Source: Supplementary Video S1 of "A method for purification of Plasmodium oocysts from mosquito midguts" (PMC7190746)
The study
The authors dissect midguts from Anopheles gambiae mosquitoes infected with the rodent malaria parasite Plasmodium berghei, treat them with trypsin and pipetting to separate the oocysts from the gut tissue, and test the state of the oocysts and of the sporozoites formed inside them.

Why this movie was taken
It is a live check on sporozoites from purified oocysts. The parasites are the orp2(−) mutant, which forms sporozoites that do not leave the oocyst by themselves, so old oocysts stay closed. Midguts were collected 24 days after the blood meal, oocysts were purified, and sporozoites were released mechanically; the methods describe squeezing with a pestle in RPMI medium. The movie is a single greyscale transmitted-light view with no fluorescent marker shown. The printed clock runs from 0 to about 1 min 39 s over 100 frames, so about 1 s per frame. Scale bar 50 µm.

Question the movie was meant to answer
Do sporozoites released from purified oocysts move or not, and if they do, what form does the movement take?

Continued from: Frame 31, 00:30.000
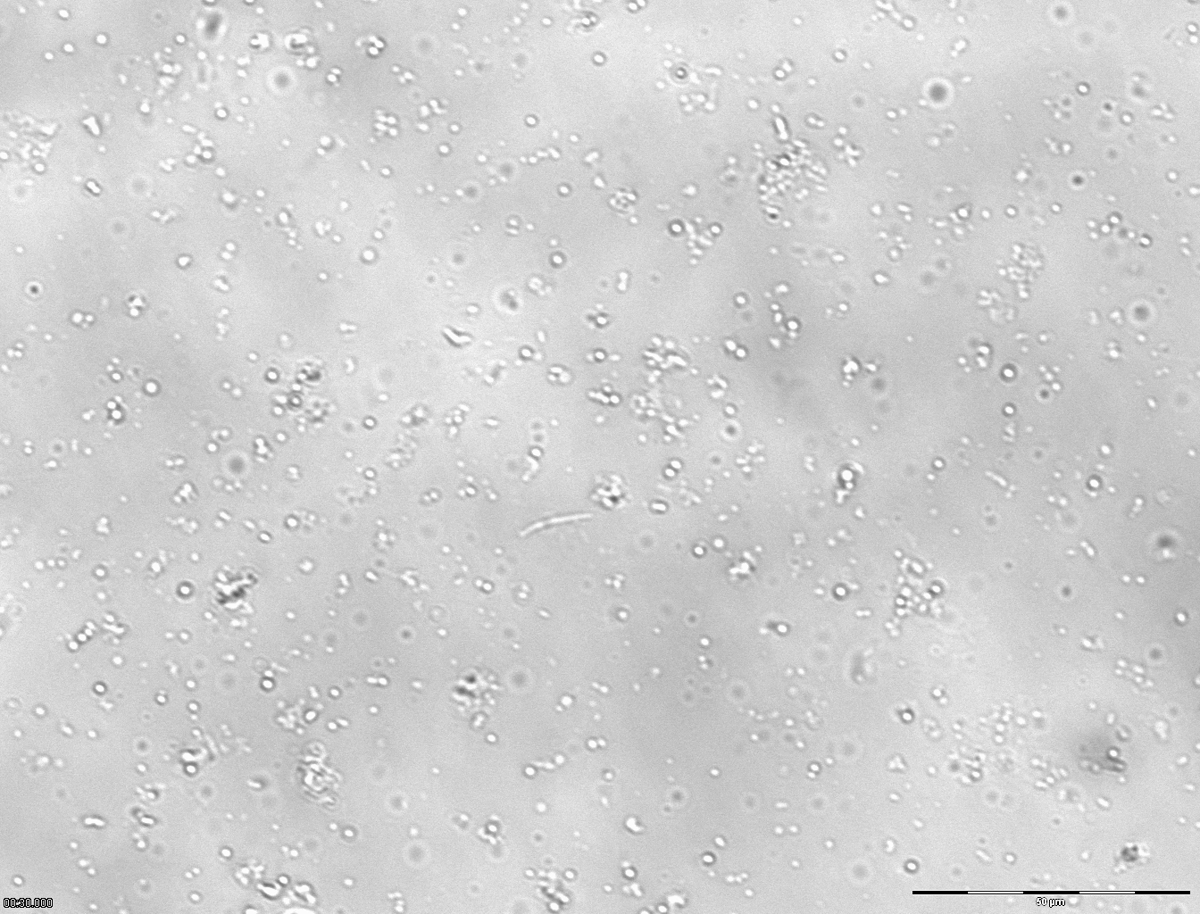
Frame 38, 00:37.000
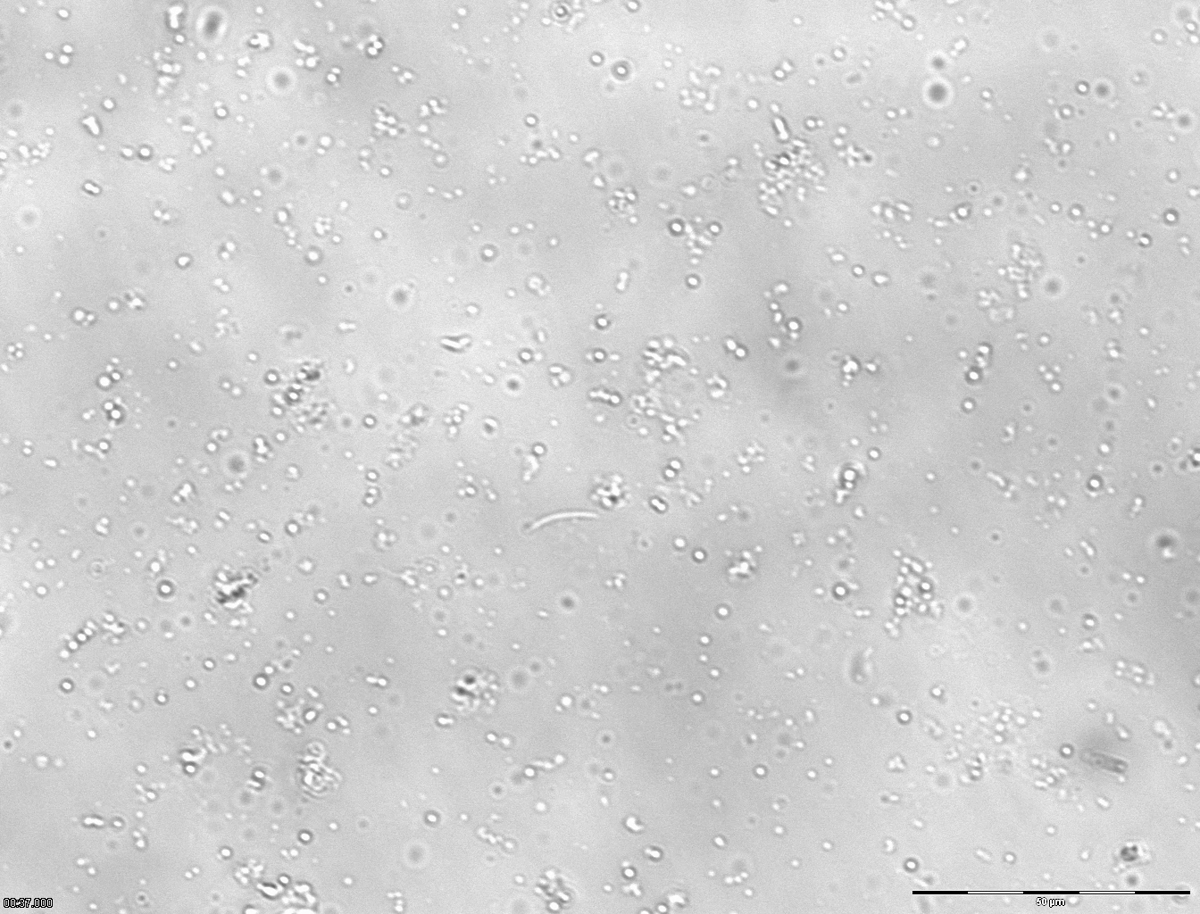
The sporozoite stirs again after a long hold, bending and shifting against the drift. For about six seconds it stays in place while its arc hardly changes; then, within roughly the last second, the body moves about 1.5 µm toward the neighbouring clump, the end away from the clump moves furthest, and the arc deepens clearly. The clump stays fixed, and an out-of-focus sphere drifts about 20 µm the opposite way, so simple drag cannot explain the shift.

This fits an actin-myosin motor working against adhesions that hold, then partly give way, and it resembles the bend and shift near the start. That makes a motor that is merely inactive less likely than I allowed. It is not proof: a flexible body tethered at one point could recoil elastically after flow pulled it, or roll about its long axis. The cell has moved only a fraction of its length, so this is still not sustained gliding; continued advance against the drift would favour the motor.

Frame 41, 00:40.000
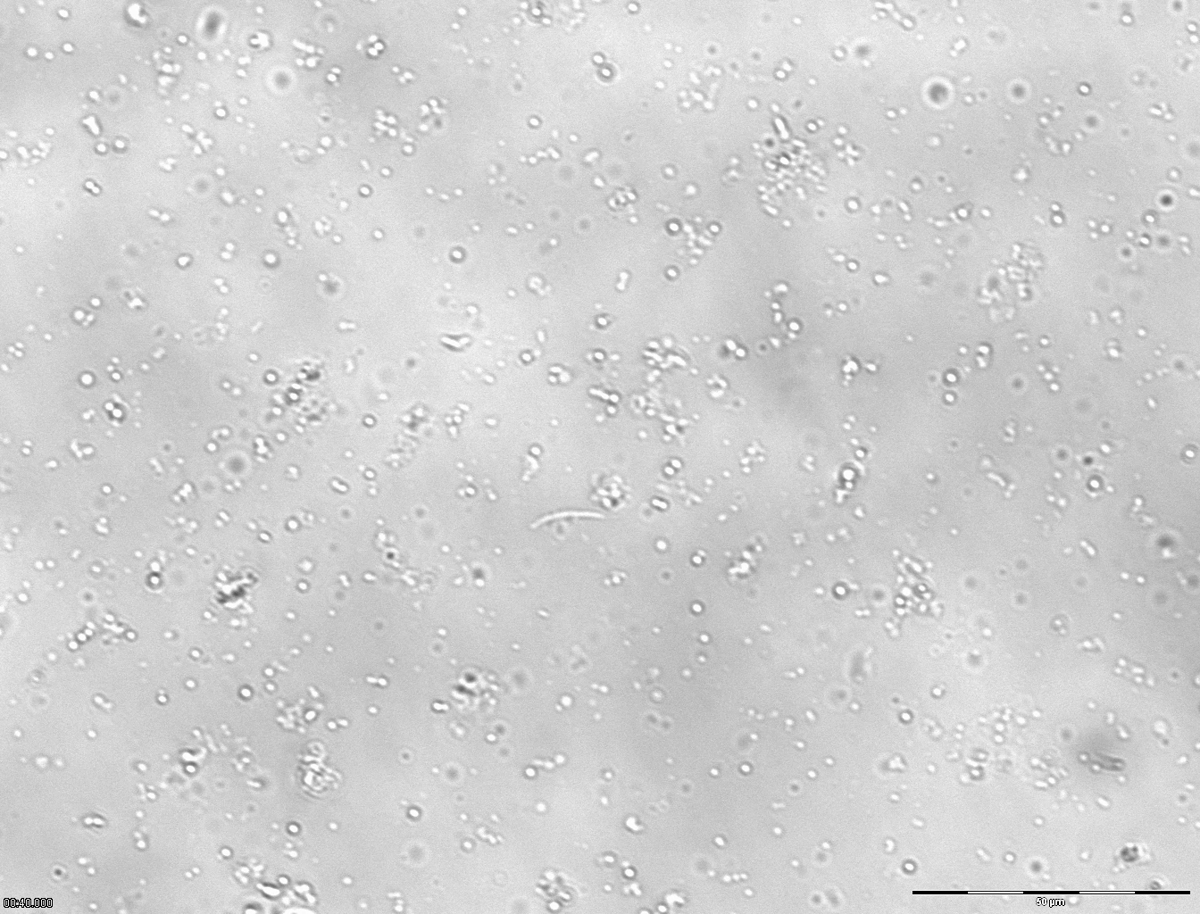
The sporozoite finishes its move against the drift and then holds, so the stroke was short rather than sustained. Within the first second both ends shift about 1.3 µm further toward the neighbouring clump, while its length and arc change little, so the whole body translates rather than just bending. For the last two seconds it stays where it is. The clump and other settled material do not move, and an out-of-focus sphere is carried about 12 µm the opposite way.

Together with the preceding shift, the cell has covered nearly 3 µm in about two seconds, near 1.4 µm/s, which is within the usual gliding range. Actin-myosin pulling on surface adhesins would fit and is the most interesting reading so far. But the two shifts roughly cancel the earlier slip downstream and the movement stops abruptly, so a tethered cell springing back to its resting position is not excluded. In other work, sporozoites can shuttle back and forth over one adhesion site ("patch gliding"); further reversals would support that here.

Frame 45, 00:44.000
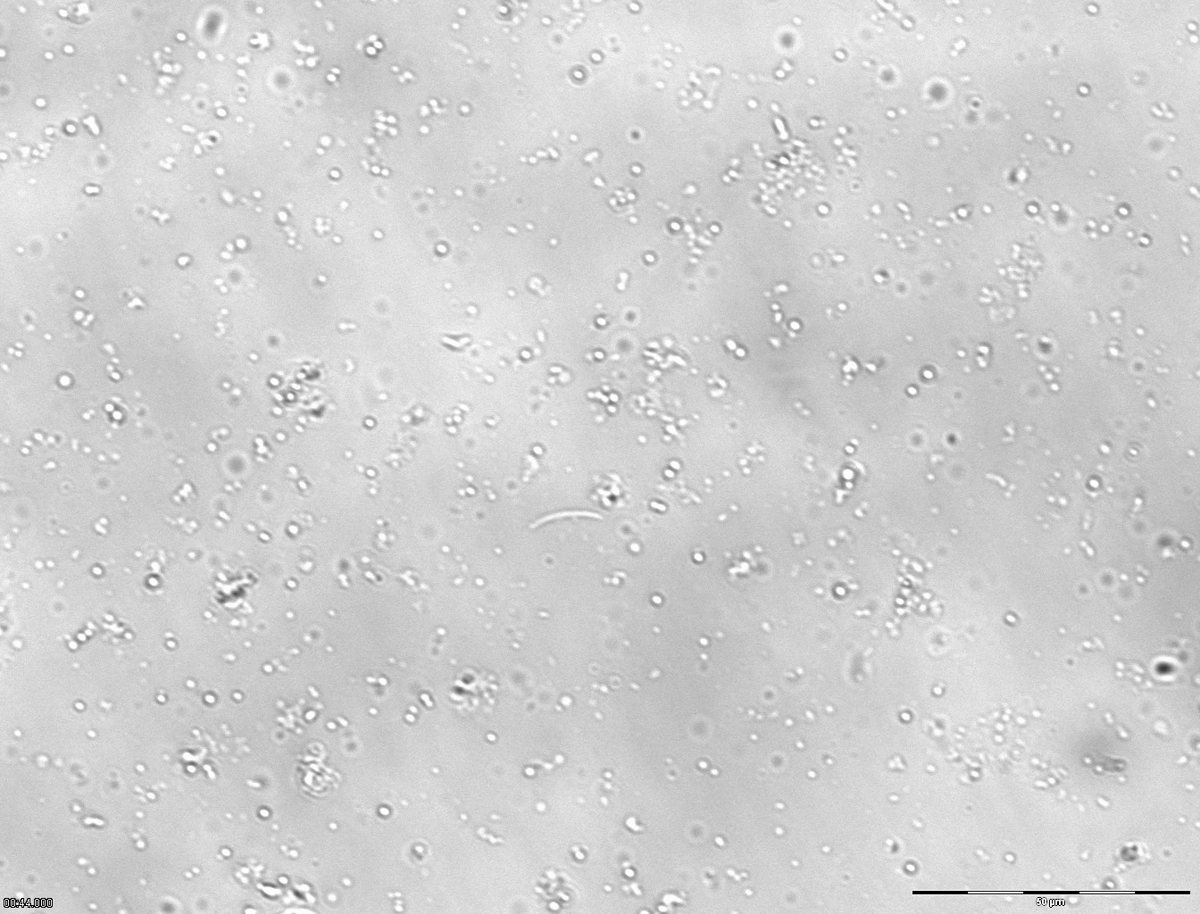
The sporozoite makes a small back-and-forth movement on its attachment without gliding. Within the first second it steps nearly 1 µm further upstream, holds there for about two seconds, then in the last second slips back by slightly more than that, finishing close to where it began beside the clump. Its arc flattens late in the hold and deepens again as the cell slips back.

Loose bodies are carried about 5–7 µm the other way throughout, so the upstream step was made against the flow and the return went with it. An actin-myosin motor could have pulled the body forward until an adhesion gave way and drag returned it. A cell rocking on an elastic contact predicts something similar, and the movement is too small to separate the two. It does show that the grip yields and recovers within seconds, as stick-slip adhesion would, and a repeated or larger reversal would support patch gliding.

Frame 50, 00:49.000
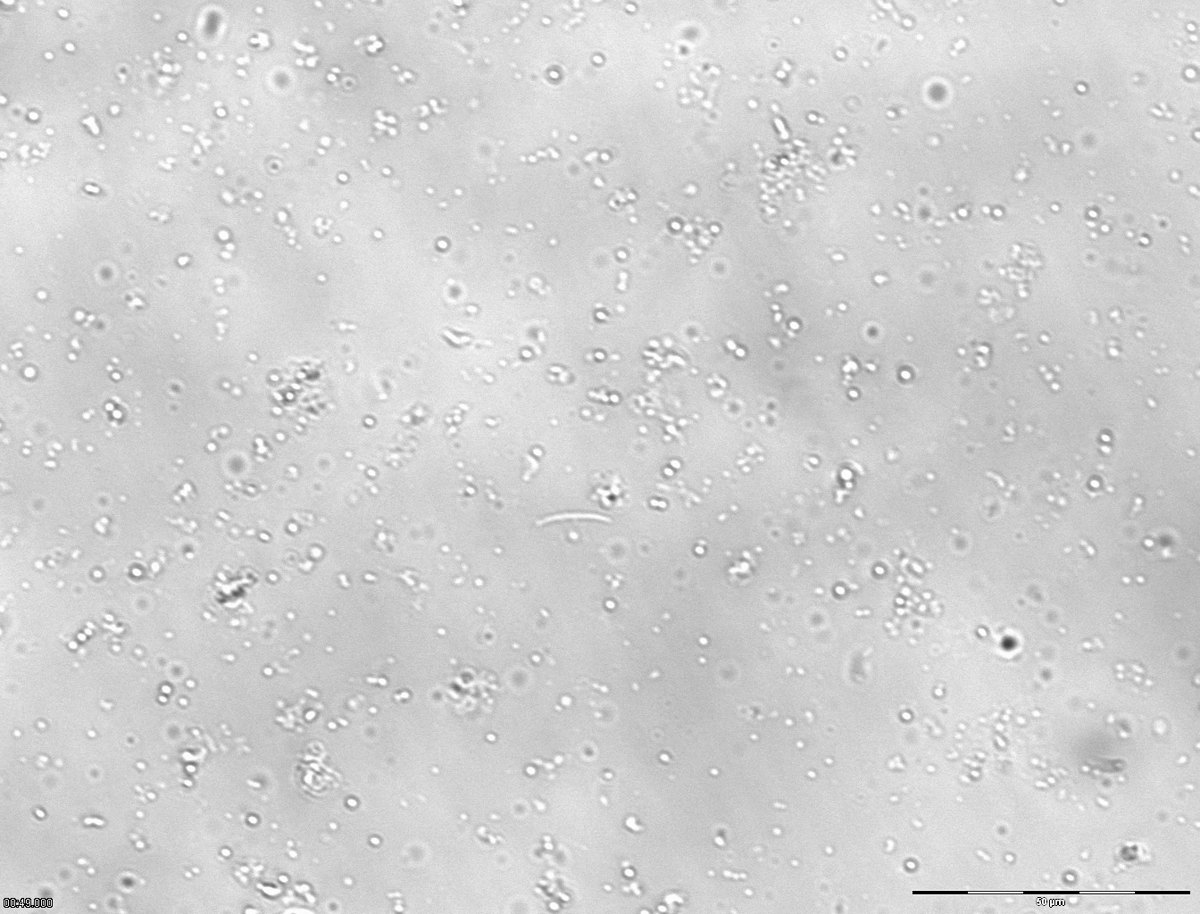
The sporozoite reverses again, with a larger stroke than before, which makes patch gliding more plausible. Over about three seconds its body eases roughly 1 µm downstream and the cell tilts. Then, within about a second, it jumps roughly 2 µm upstream and levels out. It finishes about 1–1.5 µm ahead of its last resting place, with a shallower arc, while the clump stays fixed.

A dark, out-of-focus sphere drifts steadily the other way at about 5–6 µm/s throughout, so a reversal of flow is unlikely, although flow close to the surface could differ. The cell again reaches about as far upstream as it did a few seconds earlier, without clearly passing that point, so elastic rebound on a contact is not ruled out. Still, it has now moved repeatedly against the flow, and an actin-myosin motor pulling as one adhesion yields and another grips explains that more readily than a single recoil. A flexible cell pivoting or rolling on one contact is also possible. The movement remains a small fraction of a body length and is not sustained gliding.

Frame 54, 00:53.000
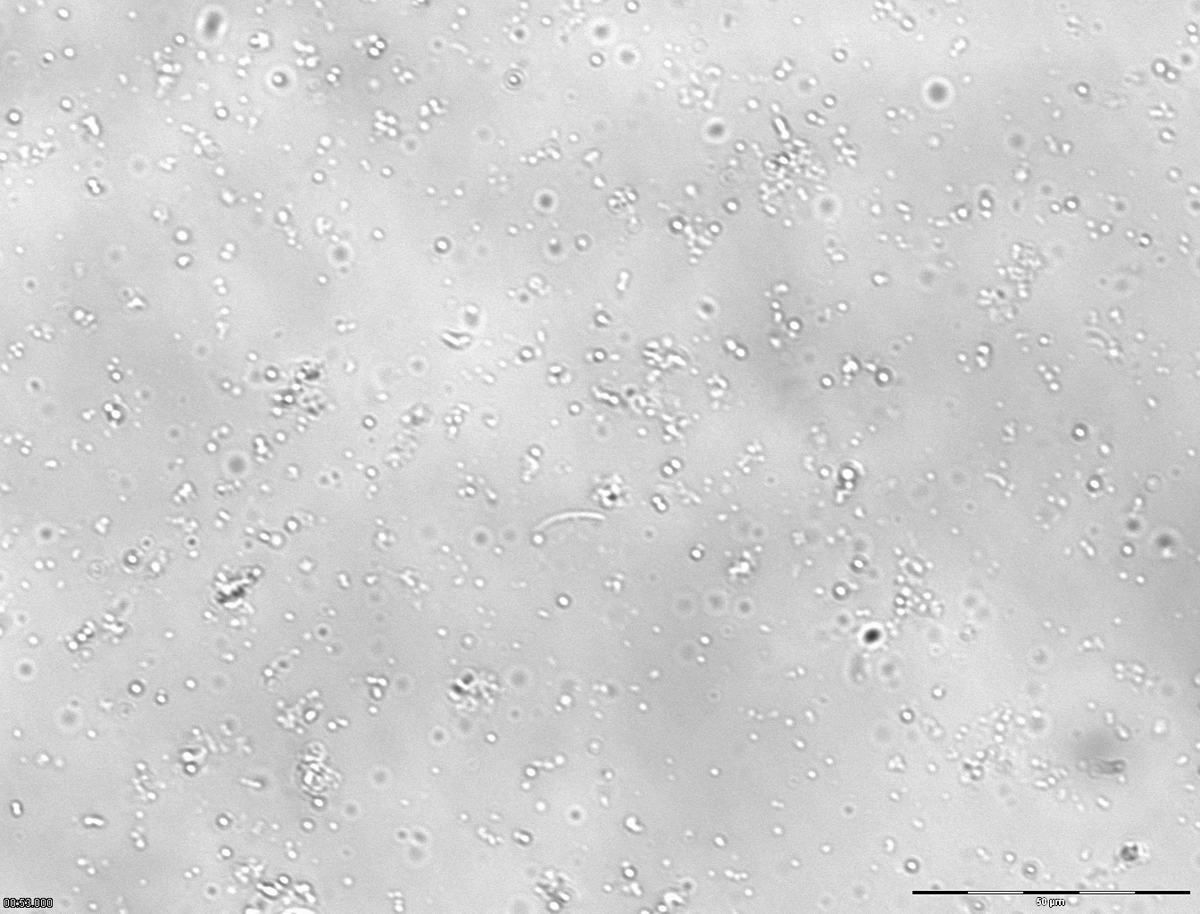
The sporozoite repeats its back-and-forth movement on a larger scale, which strengthens the case for patch gliding over a single tether recoil. In the first two seconds the body advances roughly 2.5 µm upstream, the farthest it has yet gone, and the end beside the clump dips as it turns along the cell's curve. Over the next two seconds it slips back downstream by about 3.5 µm and tilts the opposite way, finishing with its free end lower and its arc deeper than at the start. The clump does not move, and the dark sphere keeps drifting downstream at about 6 µm/s.

The upstream stroke probably reflects actin-myosin pulling against a small adhesion patch, because it carries the cell beyond any position that a rebound would restore; the return needs no motor, since drag on a partly released cell could produce it. The changing tilt also fits a flexible cell swivelling or rolling on one contact. A granule now sits at the free end, probably carried there by flow, and may exaggerate that end's bend. The cell still makes no net progress along its curve, so it is not gliding productively.

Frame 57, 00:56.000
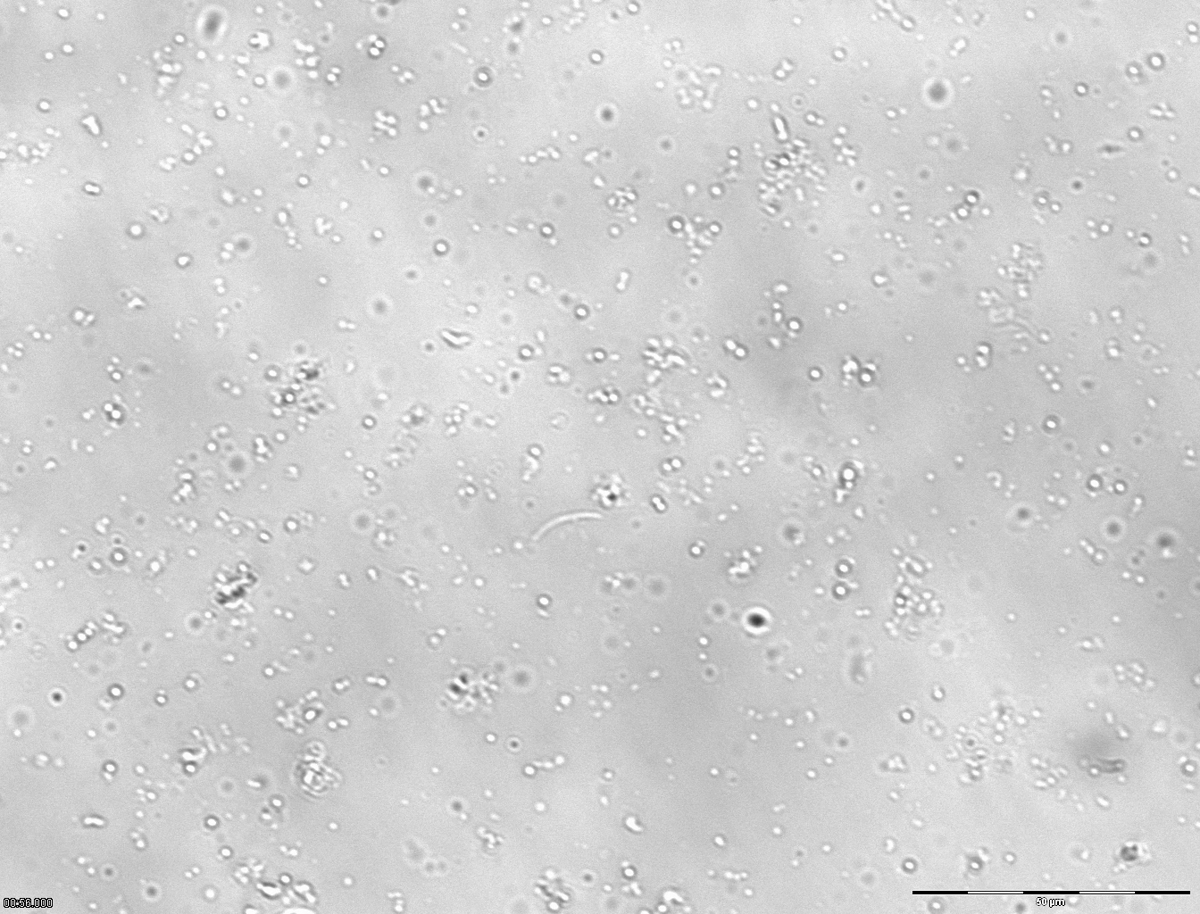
The sporozoite keeps swivelling about its attachment without advancing. Over the first two seconds its free end swings roughly 3 µm further from its old line, and the end beside the clump slips nearly 2 µm downstream, so the cell tilts more steeply. In the last second the cell swings partly back, and the clump end returns to within about half a micrometre of its starting place.

The granule at the free end stays with the cell until this return, then comes off and drifts clear, leaving that end slender. Having held briefly against the flow, it probably stuck lightly to the cell. Its loss coincides with the recovery, so reduced drag could have let a flexible, tethered cell spring back, making this stroke poorer evidence for an actin-myosin motor than the previous ones. Motor pulling on a small adhesion patch would also fit. The dark sphere still moves downstream at about 7 µm/s, so the cell remains anchored, but it is not gliding productively.

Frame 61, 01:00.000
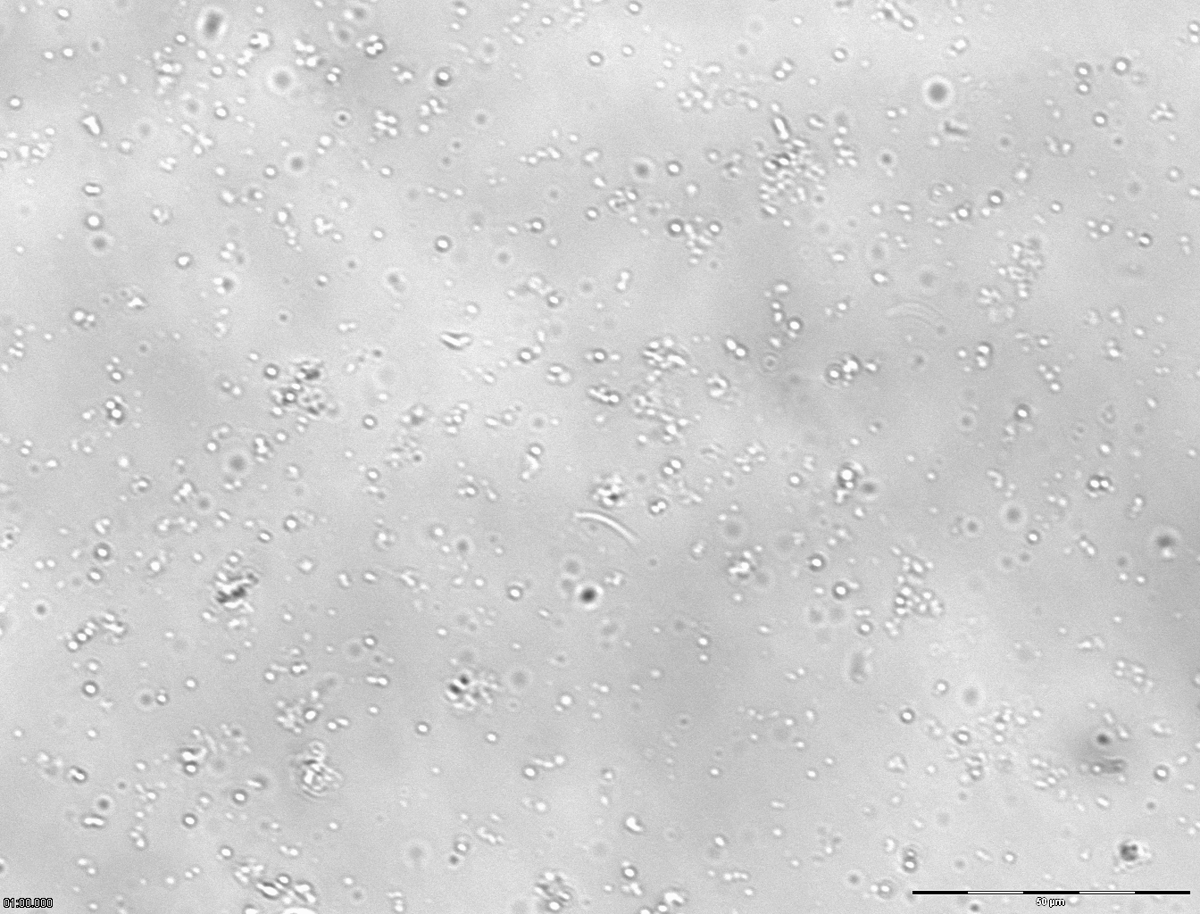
The sporozoite now glides along its own curve, the clearest sign so far of a working motor. In four seconds it advances about 8 µm upstream, over half a body length and near 2 µm/s, within the usual gliding range. The end beside the clump leads past it and curves away, while the trailing end follows the body's old track and the cell turns about 45°. The advance is quick at first, slows, then resumes, probably as adhesions grip and release at uneven rates.

The leading end is therefore probably the apical end, with actin-myosin carrying adhesins rearward beneath it. A recoiling tether or pivot would not easily carry the whole body this way. The dark sphere meanwhile drifts about 30 µm the opposite way, and a faint, out-of-focus curved body, probably a second sporozoite floating free, drifts about 20 µm with it. The earlier back-and-forth strokes now look more likely motor-driven, though that remains inference; one arc does not yet establish circling.

